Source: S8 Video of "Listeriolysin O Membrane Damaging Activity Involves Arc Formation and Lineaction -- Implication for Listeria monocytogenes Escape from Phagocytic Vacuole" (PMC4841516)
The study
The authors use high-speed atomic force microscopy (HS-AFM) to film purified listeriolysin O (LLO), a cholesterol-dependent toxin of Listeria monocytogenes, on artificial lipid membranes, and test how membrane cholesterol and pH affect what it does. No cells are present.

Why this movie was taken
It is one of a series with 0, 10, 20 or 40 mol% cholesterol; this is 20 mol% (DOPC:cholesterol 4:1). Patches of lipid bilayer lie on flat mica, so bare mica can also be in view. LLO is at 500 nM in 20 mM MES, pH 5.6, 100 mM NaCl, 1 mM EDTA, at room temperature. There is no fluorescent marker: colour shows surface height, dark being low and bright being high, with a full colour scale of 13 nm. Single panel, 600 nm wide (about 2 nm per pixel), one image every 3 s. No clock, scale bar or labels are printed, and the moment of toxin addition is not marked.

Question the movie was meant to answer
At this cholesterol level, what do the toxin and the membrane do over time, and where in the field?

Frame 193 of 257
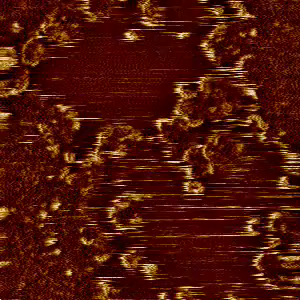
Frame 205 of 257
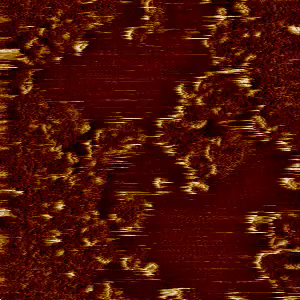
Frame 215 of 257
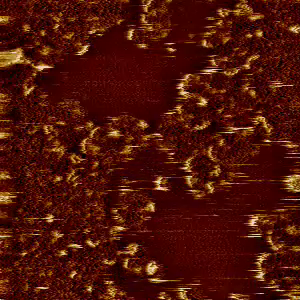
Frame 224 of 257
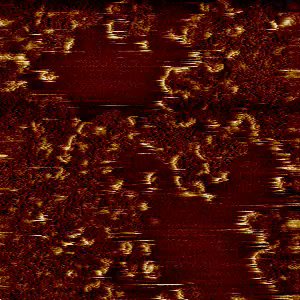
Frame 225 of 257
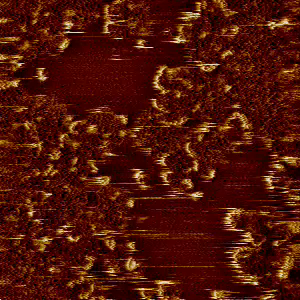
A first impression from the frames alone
Edges lined by tall arcs hold still while bilayer is lost from edges without tall arcs. Seen: the C-shaped wall on the right of the lower patch is recognisable from about frame 147 and, allowing for drift, barely moves from about frame 191 to the end (roughly 200 s). Over the same period the same patch shrinks from its left side and upper lobe. The mid-field hole likewise keeps its tall left wall while its right edge, with no tall wall, spreads into smooth bilayer (about frames 205-215). Inference: tall oligomers may cap and stabilise a lipid edge, so most loss would occur at naked edges or at edges lined by low, inserted toxin. That differs from a picture in which the visible arcs do the cutting. Counterexample: near frame 193 a tall loop jumps about 40 nm into intact bilayer, so the rule is not absolute.

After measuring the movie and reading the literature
Tall toxin arcs mark slower membrane edges
Edges lined by tall toxin arcs tended to lose membrane more slowly than low edges (21 of 27 contour readings, from a few holes read repeatedly), but some tall walls moved, and the authors had already reported that edges lined by un-inserted toxin do not advance.

Listeriolysin O assembles as tall arcs on the membrane (prepores), then sinks in as lower pores. The first reader saw edges lined with tall arcs hold still while bilayer was lost elsewhere, and proposed that tall oligomers cap the lipid edge.

The limits come first. The movie gives no reverse scan and I could not convert colour to nanometres, so toxin state and cause are untested. In the period claimed, from frame 191, the segment test is not significant: 20 of 70 low and 25 of 148 tall segments moved over 30 s (p=0.051), and 10 of 31 and 12 of 61 over 60 s (p=0.20). 

The tendency is nevertheless visible. Among contours carrying both kinds of rim, the low side was faster in 21 of 27 readings over 30 s and 9 of 13 over 60 s, the latter not significant. These readings revisit the same few holes. Along the whole perimeter, taller rims retreat less in the next 24 s (rho -0.19, beyond a shift null of -0.09). But the 10 mol% movie, without arcs, gives -0.38, so ageing or edge geometry explains part of it, and an earlier mask gave the opposite sign.

One hole is clean. After correcting a field jump of about 55 nm, the mid-field hole's tall left wall stays within 2 pixels from frame 170 to 230, while its low right edge advances about 56 nm in 180 s. Yet that wall had moved 14 nm in frames 150-170 while already tall, and an equally bright neighbouring stretch moved 32 nm. The C-shaped wall is slow, not still: 10 nm from frame 190, 30 nm since frame 148. The opposite margin's 107 nm came mostly in jumps, by merging with sites already bearing arcs.

One of five other movies, S5, repeats the behaviour with one low-rimmed hole and one tall arc. S7 shows edges advancing without arcs; S10 is equivocal.

The paper already says that a perimeter edged by prepore toxin does not propagate (Fig 2f). Its figures for this condition plot area loss, not edge speed against rim height. It also says that destruction progresses only at arc-decorated borders; the low front in S8 sits awkwardly with that, although inserted toxin may be hidden in the low rim. Suilysin arcs likewise leave an unsealed lipid edge.

So tall arcs tend to mark slower edges in this movie. The authors had named the rule; what remains is one measured hole, a weak tendency, and a mild tension with their general statement. Capping is inference.

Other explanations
1. Reverse causation or ageing: stationary edges collect toxin and become tall. For: the C-arc and lower-right mid-hole walls brighten while slow; S7 shows the correlation without arcs; the mid-hole wall was tall and moving before it stopped, so height alone did not hold it. Against: partialling out past retreat leaves rho at -0.178. ~30%.
2. Method bias (rim contrast shifts the threshold edge; local geometry alters the maximum in the search radius). For: S7, non-zero shift null, sign flip with the first mask. Against: the mid-hole kymograph shows wall and front without a threshold. ~20% as the whole explanation; explains part of the pooled rho.
3. Scan-direction artefact. For: only one scan direction is given; for left-facing edges rho is not beyond null (-0.134, p=0.23). Against: right-facing -0.158 (p=0.045) and top/bottom -0.179 (p=0.025) have the same sign. ~10%.
4. Arcs do the cutting, as in Fig 3c. For: tall walls that moved, S9 and Fig 3c. Against as sole mechanism: the low front in the mid-field hole (1 hole). Probably coexists.

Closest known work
PMC4841516 (source, opened): nearest. Same rule for a prepore-lined perimeter in S5/Fig 2f. What is left: one measured hole and a weak edge-wise tendency in S8, and its tension with 'only arc-decorated borders progress'.
PMC4381977 (suilysin AFM/EM, opened in passages): inserted arcs leave 'an unsealed edge of the lipid bilayer'; disulphide-locked prepore mutant largely prevents perforation. Differs in toxin; no growing front tracked in the passages read.
PMC9884259 (streptolysin O HS-AFM, opened in passages): prepores 10-12 nm, pores 6-8 nm, chain-reaction insertion; no large-scale edge retreat in the passages read.
PMC4043118 (incomplete pneumolysin oligomers): not opened, abstract opening only.

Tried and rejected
First mask (no irreversibility) gave a positive height-retreat correlation; attributed to scan streaks inside smooth bilayer and replaced by a majority-filtered, monotone-loss mask. S9 could not be segmented reliably. S10 contours stray into debris-free areas, and its difference is p=0.37 or 0.007 depending on threshold, so not used. A brightness difference between moving and static tall walls was sought and not found (326 against 331). Event counts were run at two windows: 30 s favours the claim, 60 s is not significant; a first attempt at that script failed on a syntax error. Colour was not calibrated to nm. The reported 40 nm jump near f193 was not measured. Trace/retrace and rotated scans are not available.

